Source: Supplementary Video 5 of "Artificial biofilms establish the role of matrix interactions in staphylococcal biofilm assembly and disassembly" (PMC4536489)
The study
The authors mix planktonic Staphylococcus epidermidis RP62A cells with chitosan, a polysaccharide standing in for the natural biofilm matrix, to make artificial biofilms ("constructs"). They vary cell density, chitosan concentration and pH, and track individual cells to study the mechanics of the material around them.

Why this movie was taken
It is one of a set of videos of constructs at different pH. This is a low cellular density construct (cells at OD600 = 1.0, 0.05 wt.% chitosan in tryptic soy broth with glucose), whose pH was lowered from 5.3 to 4.4 with acetic acid; imaging was 3 h after the change. Cells are stained with Syto9 (green, a nucleic acid dye); no chitosan label is mentioned for this video. Single-plane confocal time series, 100x objective; the methods give 150 images of 31 × 31 µm at 15 frames per second. No clock is printed. A title card comes first, then a single panel. Scale bar 5 µm. Some samples contain a few initially flocculated bacteria.

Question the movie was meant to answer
How, if at all, do the individual cells move in this construct at this pH?

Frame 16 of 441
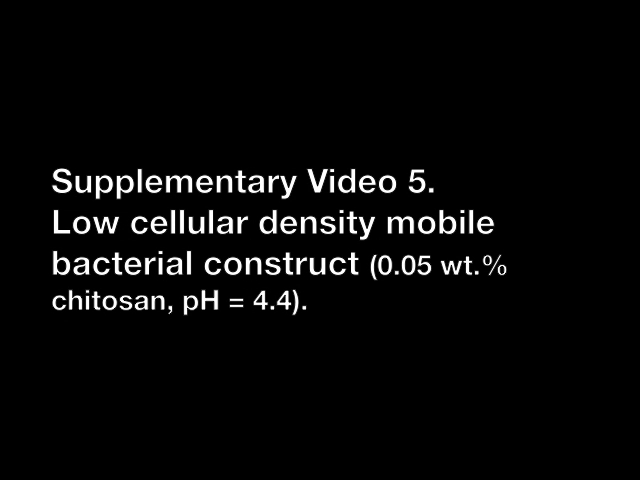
Staphylococcus epidermidis is a round bacterium roughly a micrometre across, with no flagella, so it cannot swim; a suspended cell moves only by thermal jostling, flow or the motion of whatever holds it. In a natural biofilm, the cells are held in a matrix that includes PIA, a partly deacetylated, positively charged polysaccharide of N-acetylglucosamine. Chitosan, a related glucosamine polymer, stands in for it here. With a pKa near 6.5 (PMC5085695), its amines should be mostly protonated at both pH 5.3 and 4.4. The authors nevertheless report that this construct is arrested at pH 5.3 because its chitosan is unstable there, and they credit the acid with starting to dissolve it. Polyanions in the medium or on the walls could make charged chitosan less soluble than its own charge predicts. The acid also protonates some wall carboxylates, which could weaken chitosan's bridging between cells.

The movie therefore uses the cells as their own mechanical probes. A free coccus in a water-like medium should wander about a micrometre in a second, whereas one held by a polymer network or flocculated with neighbours should only jiggle in place. Syto9 binds nucleic acids, so it will mark the cells but not the chitosan, whose state must be inferred from their motion.

No cells are visible yet. The title card calls this low-density construct "mobile", which is the authors' classification; whether the cells diffuse, drift together or stay bound remains to be seen.

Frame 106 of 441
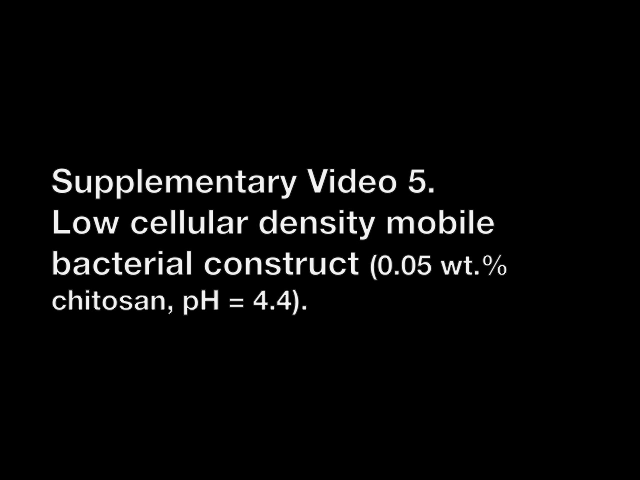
No bacteria have been shown yet: the title card is still up and only beginning to fade, so this interval says nothing about how the cells move, and "mobile" remains the authors' label.

The timing does limit what the coming images can tell us. The acid was added about three hours before imaging, so the movie should show the state the cells and chitosan had reached by then, not the loosening or rearrangement itself. By the stated settings, the 150 images span only about ten seconds. That is far shorter than a staphylococcal division cycle, so growth cannot account for any displacement. Because only one optical plane is recorded, a free coccus could also leave view by diffusing or settling out of focus, without having been lost or killed.

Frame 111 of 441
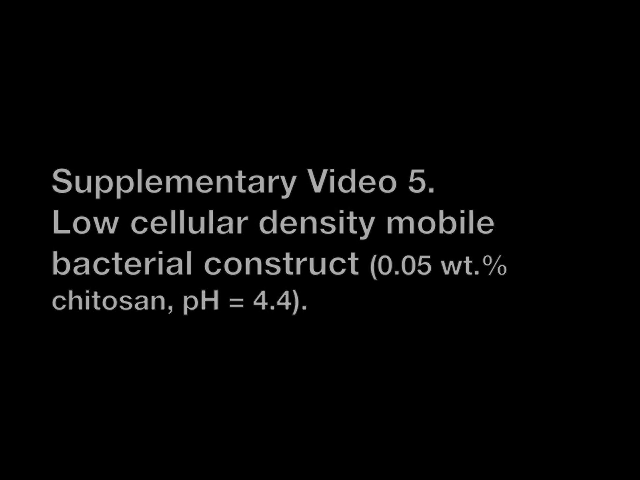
The bacteria are still out of sight: only the title card dims over this interval, so nothing can yet be said about how the cocci move or whether chitosan holds them.

One refinement to the earlier charge argument is that acid at pH 4.4 should neutralise only part of the staphylococcal wall. The phosphates of teichoic acids, which are known to stay ionised well below this pH, would still offer negative sites to chitosan's protonated amines. Mobile cells would therefore not prove that chitosan has let go of them; a coccus could wander while coated in polymer, provided the chains no longer link it to a network or to its neighbours.

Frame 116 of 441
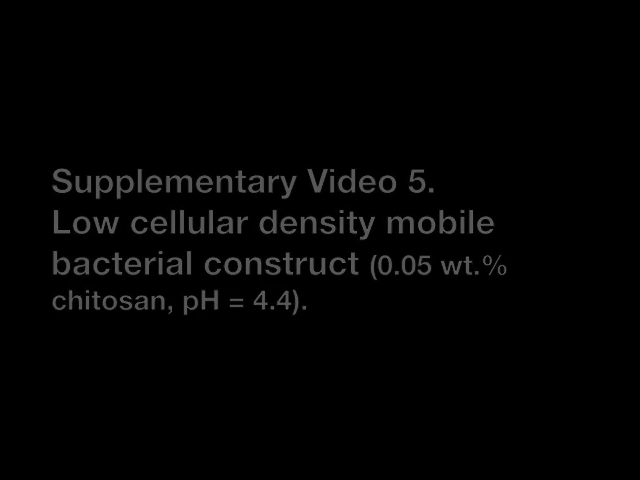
The staphylococci are still not in view; only the title card fades further, so this interval adds no evidence about how they move or whether chitosan restrains them.

The composition on the card does suggest what could hold them. At 0.05 wt.%, dissolved chitosan of ordinary chain length is probably near or below the concentration at which its coils overlap, so the polymer in solution is unlikely to form a gel by itself. Two other things could still hold the cells: chains bridging from one wall to the next, which should be few at low cell density, or chitosan that comes out of solution and traps cells, which is how the authors explain the arrested construct at pH 5.3. If the acid has dissolved the polymer and bridges are few, single cocci should wander independently of their neighbours, while any flocculated cells should move together as a slower unit. A shared drift of all cells would instead point to flow.

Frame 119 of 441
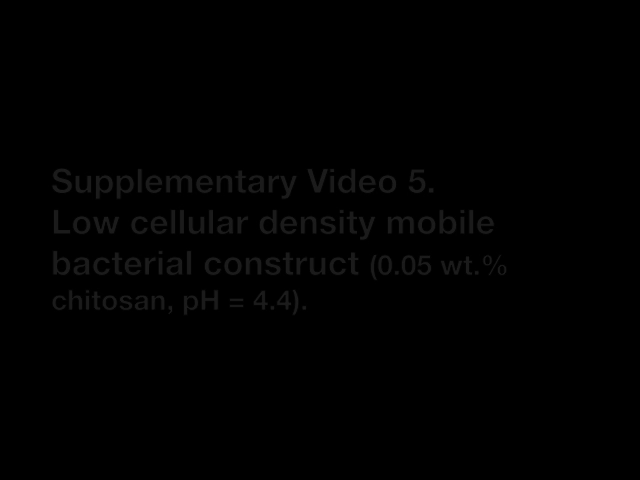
The cocci have still not appeared; the title card is almost gone and no cell signal shows behind it, so this interval neither supports nor weakens any of the ideas about what holds them.

When cells do appear, their motion will not tell us whether they are alive. Syto9 crosses the envelopes of live and dead bacteria alike, and a dead coccus jostles thermally just as a live one does. Three hours at pH 4.4 in acetic acid is probably stressful, because the undissociated acid diffuses through the membrane and acidifies the cytoplasm, and chitosan itself can disturb bacterial envelopes. Any mobility should therefore be read as a property of the polymer and the cell surfaces, not of metabolism.

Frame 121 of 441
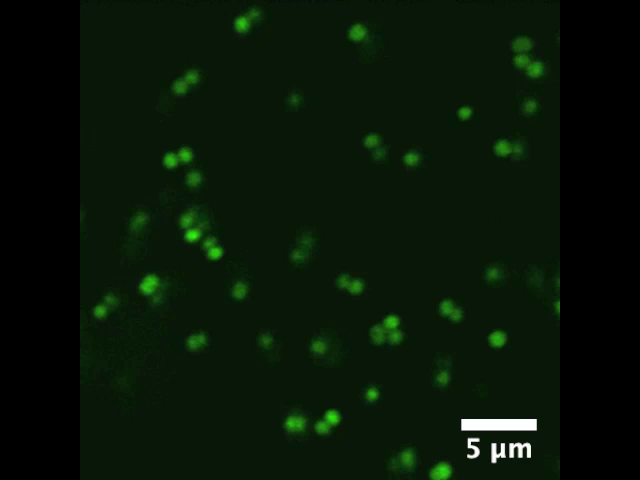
The staphylococci are now in view, dispersed as small units with no continuous network of touching cells. Round, Syto9-stained cocci about a micrometre across lie singly, in pairs and in a few groups of three or more, mostly separated by several micrometres of unstained medium. Many pairs are probably sisters that have divided but not split their shared wall, since staphylococci often stay attached after septation, although chitosan bridging could also hold two cells together. The looser string of singles, pairs and a cluster on one side may be a remnant of flocculation, or just chance.

Some cells are dim and blurred, often beside a sharp partner, so the units extend through depth and pairs lie at different tilts.

A single image cannot show mobility. The moving unit will often be a pair rather than the lone coccus I assumed, and a free pair should tumble within seconds as well as wander, whereas a tethered one should keep its orientation.

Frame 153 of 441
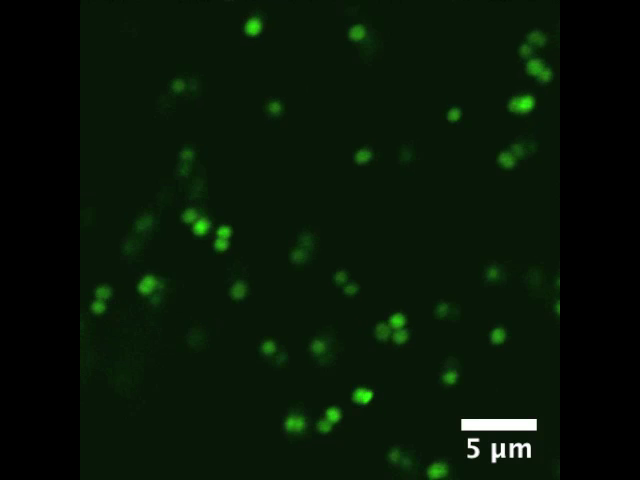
Much of this population is freely suspended, while a second set stays put. Many units shift by roughly half to one and a half micrometres in unrelated directions, so thermal diffusion fits better than a shared flow. Pairs also tumble: one turns upright as it pulls away from the cluster beside it, and an apparent single dims, then returns as a bright pair, so some of the "singles" I counted were probably pairs seen end-on. One pair fades almost completely while others sharpen, consistent with movement in depth rather than changing stain.

If playback is near real time, this is about a second, and such steps suggest a medium not much stiffer than water, with few chitosan bridges.

Several cells and a side-by-side pair, however, keep their position and orientation among moving neighbours. They are probably stuck to the coverslip or held in a local polymer patch. The loose string changes its internal spacing, so it is not a rigid floc; the compact trio does keep its shape as it shifts.

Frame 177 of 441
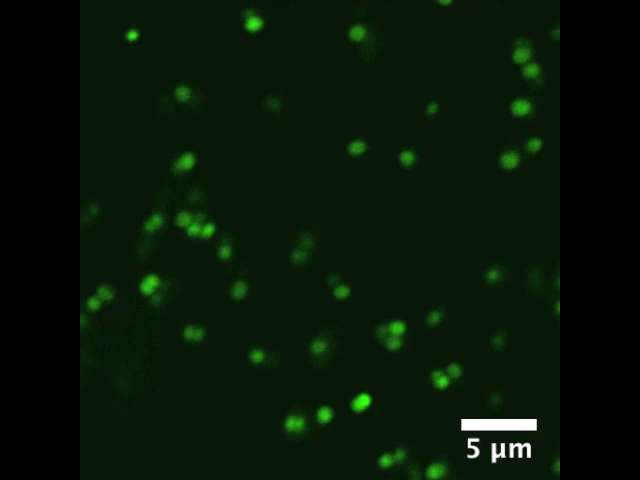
The free cocci keep diffusing, and their turns now show more clearly that the moving unit is often more than one cell. Near the bottom, a pair swings until its partner is hidden and it looks like one round cell; the pair beside the cluster likewise tips almost end-on. An apparent single opens into a group of three, so small clumps are undercounted in one plane. The compact trio tilts and shifts by only about half a micrometre while staying together, as expected for cells joined by unsplit walls or short polymer bridges.

One small coccus drifts about 1.5 µm, changing heading on the way, which favours thermal wandering over flow. At the upper left another small coccus, about 0.6 µm wide in the image against about 1 µm for ordinary cells, brightens from almost nothing within a few frames and barely moves sideways. It has probably risen into the focal plane, and it then shines brighter than most cells, so it may be compact or bind more Syto9.

The held set is also unchanged: a sharp pair, several singles and a dim pair barely move. If that pair is dim because it lies at another depth, the coverslip alone cannot be holding every fixed cell; but it could equally be poorly stained, so this does not yet favour chitosan over glass.

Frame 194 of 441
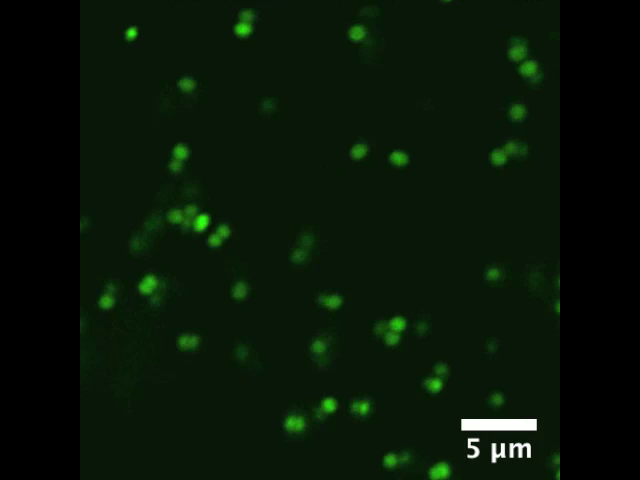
The free staphylococci keep tumbling as whole units, so their partners travel with them rather than exchanging. The pair beside the cluster, nearly end-on before, swings back until both cells lie in the plane while moving about 1 µm. Such back-and-forth turning fits thermal rotation, without any tether fixing the pair's angle. A coccus in the lower centre reveals a dim partner; both then sharpen and fade together, so the pair first tilts into the plane and then leaves it. The bright pair nearby also turns, while the cocci of the compact trio stay together.

On the right, an apparent single closes on a neighbour, from nearly 2 µm to about 1 µm between centres, as it resolves into a blurred pair. They may be touching, overlapping at different depths, or starting to bridge; lasting shared motion would support bridging.

The sharp pair and dim pair still keep their places and angles among these tumbling neighbours, strengthening the case for two populations: mostly mobile, with some cells locally restrained.

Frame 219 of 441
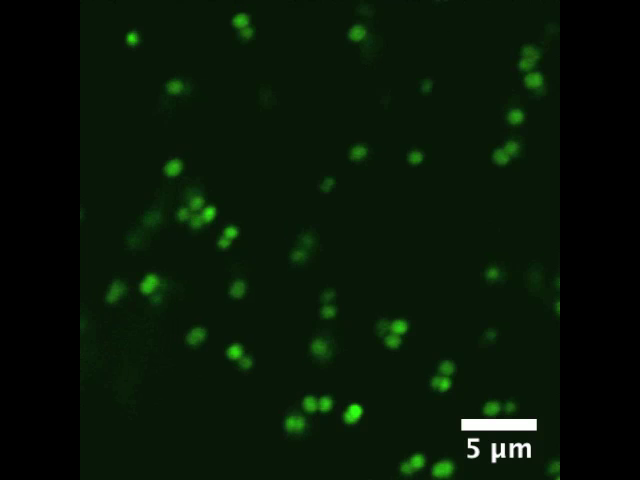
The free staphylococci keep rotating through depth as joined pairs, so the polymer holds neither their position nor their angle. A side-by-side pair in the lower centre tips end-on, passes for one round cell, then reopens nearly upright: roughly a quarter turn, plausible for a coccus pair in a water-like medium over about a second. To its left, a faint cell sharpens, then reveals its partner, while the pair above the cluster collapses into one bright spot.

Neighbours also separate: one apparent single moves about 1 µm away from another that barely shifts, so no taut link couples them. On the right, both close groups persist, and the upper one shifts almost 1 µm together, which favours attachment over chance overlap but cannot distinguish chitosan bridging from unsplit walls. The compact trio blurs, then regains its shape.

The sharp pair and dim pair again keep place and angle, so their restraint outlasts their neighbours' turns.

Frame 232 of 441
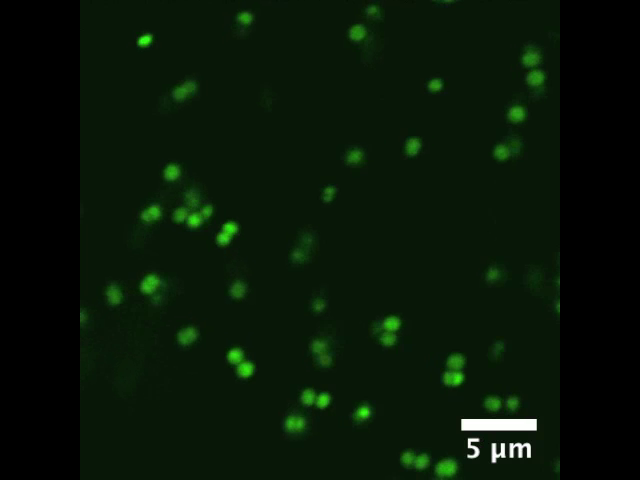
The free staphylococci keep diffusing in unrelated directions, but somewhat more slowly than isolated cells would in water. If playback is near real time, about 0.4 s has passed, and the free units have moved about 0.5 µm r.m.s., with a median near 0.35 µm. Only a few go further, among them the small bright coccus near the upper left at about 0.8 µm. Thermal motion should carry a micrometre-sized coccus or pair in water about 0.7-0.9 µm. The shortfall need not be chitosan: the authors' denser, chitosan-free suspension moves about as little over such times, so drag near the glass, crowding or clumping could account for it. A pair at the bottom turns roughly 45° within the plane.

Pairs also turn through depth: one opens at the upper left, while the top pair loses its partner from focus. Beside the cluster, a faint blur sharpens into a pair arriving from another depth. The cluster's cells trade brightness yet stay adjacent, as if it tilts as one flexible unit. The trio at lower right shifts and turns without separating.

The sharp pair, dim pair and several singles remain in place, so a minority still looks restrained.

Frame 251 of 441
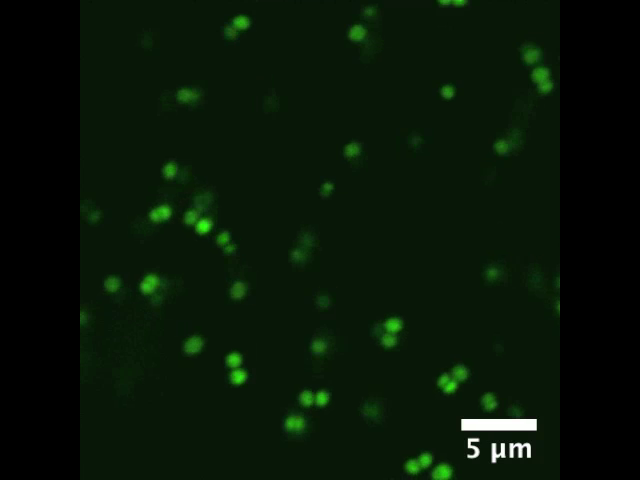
The joined staphylococci turn as intact units at close to the rate expected in water, so chitosan adds little rotational drag. If playback is near real time, about 0.6 s passes. The pair beside the cluster swings through roughly 65°, and the bottom pair through about 45°. For a micrometre-sized doublet in water, I would expect around 40°.

The trio at lower right tells most: its side-by-side cells and the third cell rotate together by about 40° while keeping their arrangement. It behaves as a rigid body, which favours unsplit walls or tight contact over a floppy polymer link. The visible cells of the cluster likewise shift about 0.7 µm together, while a fourth sinks out of focus.

Other cocci move in depth: the bright upper-left cell flickers and fades with little sideways movement, while the top pair and a third cell in the upper-right group come into view.

The sharp pair, dim pair and several singles remain fixed.

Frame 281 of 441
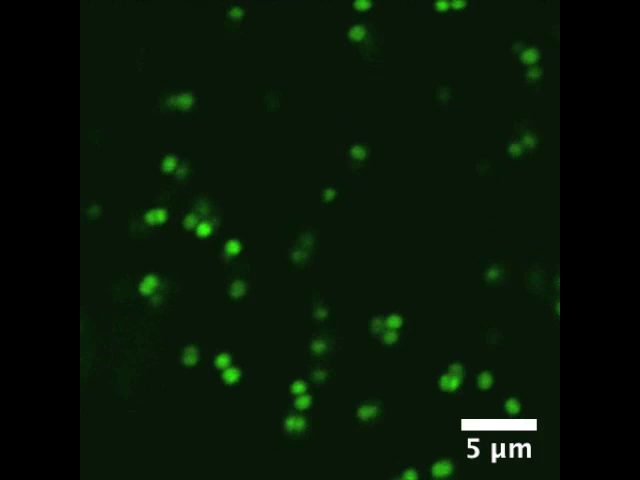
Whatever holds the fixed staphylococci acts very locally: a free pair turns beside a held one without being slowed. The side-by-side pair in the lower centre swings past upright, a little over 90° in roughly a second if playback is near real time. That is large for one doublet but within the thermal range in water. The turn ends about 1.5 µm from the fixed sharp pair, which keeps its place and angle.

If the two lie at similar depth, a chitosan patch around the held pair must be small or very soft. Direct adhesion to the glass is a simpler explanation, because the authors' suspension without chitosan also contains a minority of fixed cells.

Elsewhere free units keep exchanging with other depths. A coccus on the left fades out, a pair low in the field sharpens, and the pair beside the cluster tips end-on. The right-hand pair moves almost 1 µm as a unit, supporting real attachment. The dim pair and several other cells remain fixed.

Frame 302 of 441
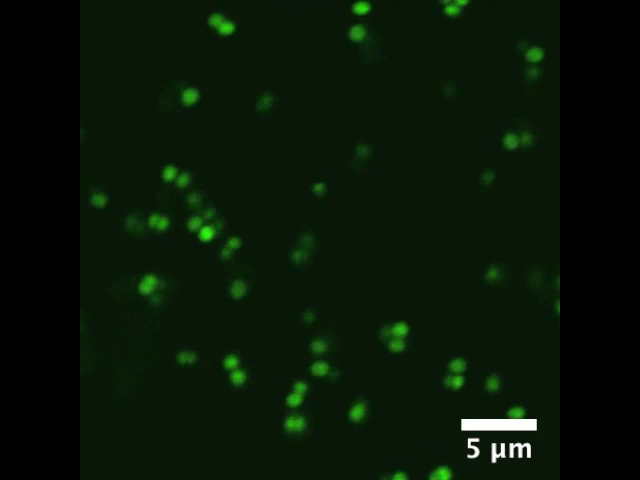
The free staphylococci keep moving independently of close neighbours, so neither a shared flow nor an elastic web links them over a few micrometres. On the left, one pair turns from near-upright to side-by-side, while the pair about 2.5 µm away slides about 0.5 µm with its angle almost unchanged. If playback is near real time, this takes about 0.7 s.

The pair above the held sharp pair swings back through upright by about 45°, reversing its last turn. That suits thermal rotation, because a persistent torque would have kept it going. To its right, another pair brightens, dims as a unit, then refocuses nearly upright, so it both tumbles and moves in depth. The apparent single at the upper left shifts about 1.2 µm and opens into two cells.

The trio in the centre-right moves about 0.5 µm intact. Beside the multicellular cluster, a faint coccus seems to draw away, so it was probably a passing neighbour at another depth. The sharp pair, dim pair and several singles stay fixed.

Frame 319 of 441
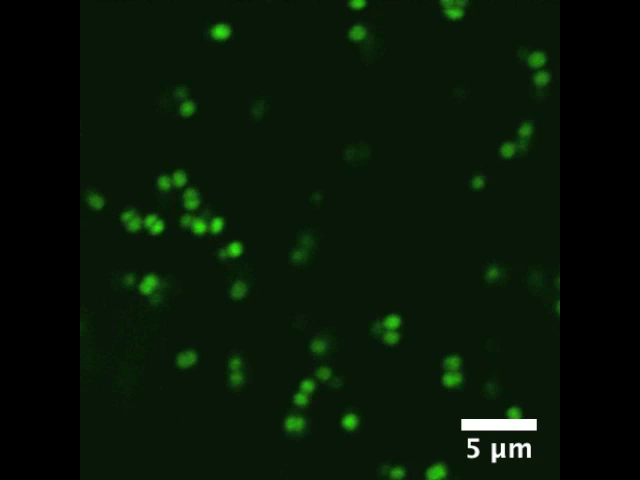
The free staphylococci keep diffusing as joined units, and more of these look like small clumps than earlier counts suggested. On the left, the blur beside a side-by-side pair sharpens into a second pair, so two doublets now lie about 1.6 µm apart. A dim shape has stayed within about 2 µm of that first pair since the cells came into view, longer than two free units would probably remain neighbours, which hints at a loose link. The right-hand pair opens over the last third of the interval: its outer cells end about 1.8 µm apart, with a dim cell between them. It is therefore probably at least three cells, although a passing neighbour could also explain it.

Multicellular units differ in how they hold shape. The centre-right trio moves about 0.7 µm with its arrangement intact. In the cluster, two cocci shift about 0.6 µm while the one beside them sharpens but hardly moves, turning a triangle into a row. That suggests a soft link, perhaps chitosan, though tilting of a rigid clump could look similar.

The pair beside the cluster turns about 25°, while two others, at the upper left and low in the field, tip end-on. Headings still differ, arguing against flow. The sharp and dim pairs and several singles remain fixed.

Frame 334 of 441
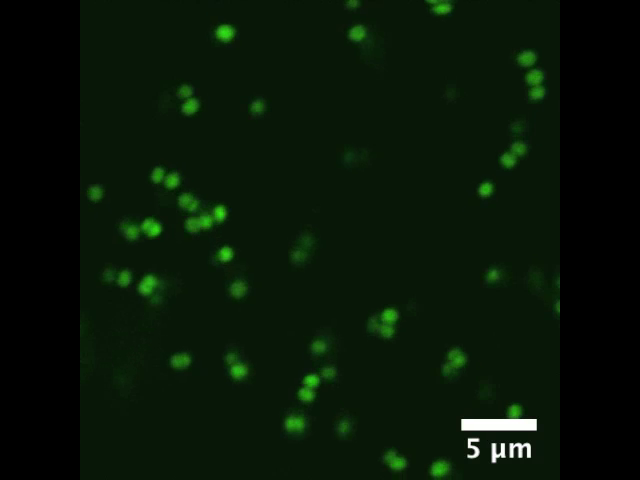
The free staphylococci keep diffusing and turning, and the right-hand groups now separate firm attachment from looser association. The middle coccus of the supposed lower trio sharpens beside its lower partner, but the outer one then fades as its gap to the middle cell widens from about 1.1 to 1.5 µm. Tilting a row can shorten its projected spacing but not stretch it, so this cell is on a slack link or, as I first allowed, a passing neighbour. The group above comes fully into focus as three adjacent cocci in a row.

In the cluster on the left, the row of three rotates in one sense while its bend partly straightens, again hinting at some flexibility. The pair beneath it tips nearly end-on. Near the left edge, an apparent single opens into a pair as it shifts.

The centre-right trio moves about 0.4 µm intact. The sharp pair, dim pair and several singles remain fixed.

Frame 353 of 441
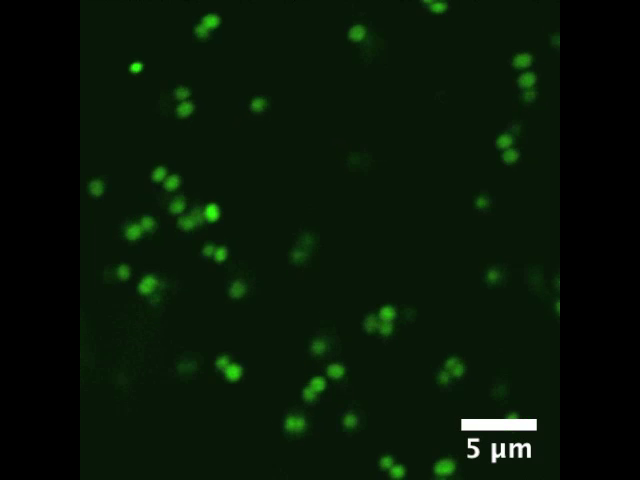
The free staphylococci keep tumbling while the polymer leaves them in place as units, and the right-hand group now looks hinged. Its two adjacent cocci rotate together by about 65°, but the dim outer cell stays beside the upper one instead of swinging round with them. A rigid trio cannot do that, so a slack link, possibly chitosan, or an unattached neighbour remains likely.

A small, unusually bright coccus returns at the upper left within a few frames, with little sideways movement, so it probably rose into focus. Its size, brightness and place suggest it is the one that faded from view there earlier. It is again about 0.6 µm wide in the image, and its stronger Syto9 signal may mean a more permeable or compact cell, but stain alone cannot show death. Below, a side-by-side pair fades out as a unit, leaving the plane.

The pair beneath the cluster and the bright upper-left unit open from apparent singles. In the cluster, one end of the row brightens as its middle cell dims, consistent with tilting. The sharp pair, dim pair and several singles remain fixed.

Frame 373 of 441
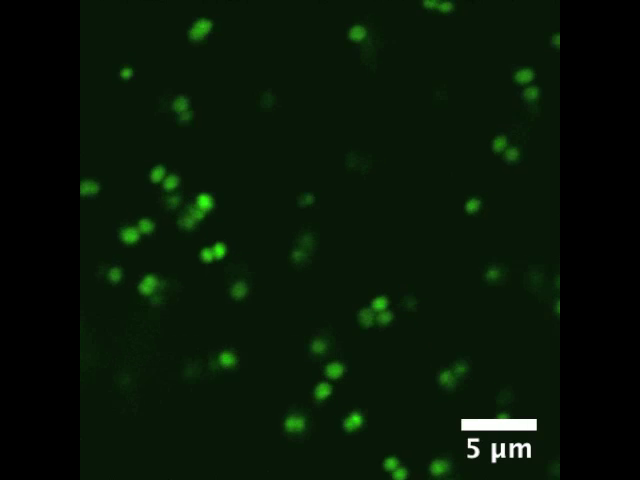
The free staphylococci keep reversing their turns, as expected of thermal rotation without a steady torque. The pair beneath the cluster first turns one way by about 15°, then swings back through roughly 50° in the last third of a second, if playback is near real time. The pair above the sharp pair turns upright, then tips end-on.

The multicellular units again differ. The centre-right trio shifts about 0.6 µm and turns about 20° with its arrangement intact. The row in the cluster swings about 25° around one nearly stationary end, so that end may be anchored. The upper-right group drifts almost 1 µm together while its third cell leaves focus.

The small bright coccus drifts about 0.7 µm, nearly vanishes and returns dimmer. Focus may therefore explain much of its brightness, which weakens my permeability guess.

The sharp and dim pairs and several singles remain fixed.

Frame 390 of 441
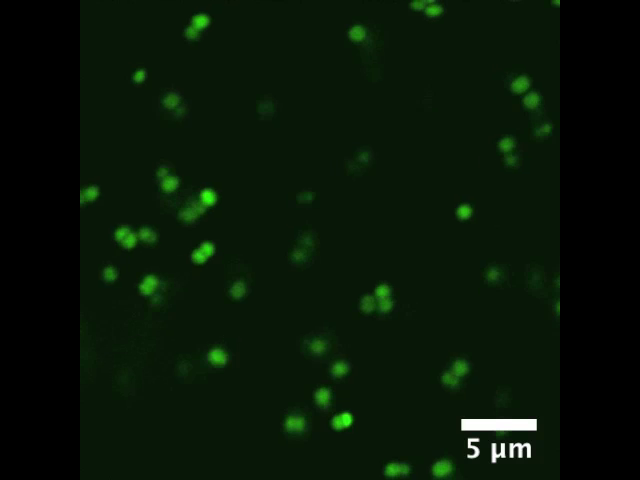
The free staphylococci keep diffusing and turning in unrelated directions, and the multicellular cluster now looks less anchored. Its row shifts about 0.4 µm as a whole, both ends included, so the stationary end I noted last time was probably chance rather than tethering.

To the left of that row, the two doublets had lately looked like a close pair of single cells; now each resolves into two again, one clearly and one faintly, about 1.4 µm apart. They may be linked by polymer or incompletely separated after division, and since they have stayed neighbours while tilting in and out of the plane, chance proximity is becoming less likely. The bottom pair rotates about 50° in roughly 0.6 s if playback is near real time, while the centre-right trio moves about 0.8 µm with its arrangement intact.

Focus accounts for other changes. The small bright coccus fades and returns almost 1 µm away, and the unit above the sharp pair briefly shows a dim partner before going end-on again. The sharp pair, dim pair and several singles stay fixed.

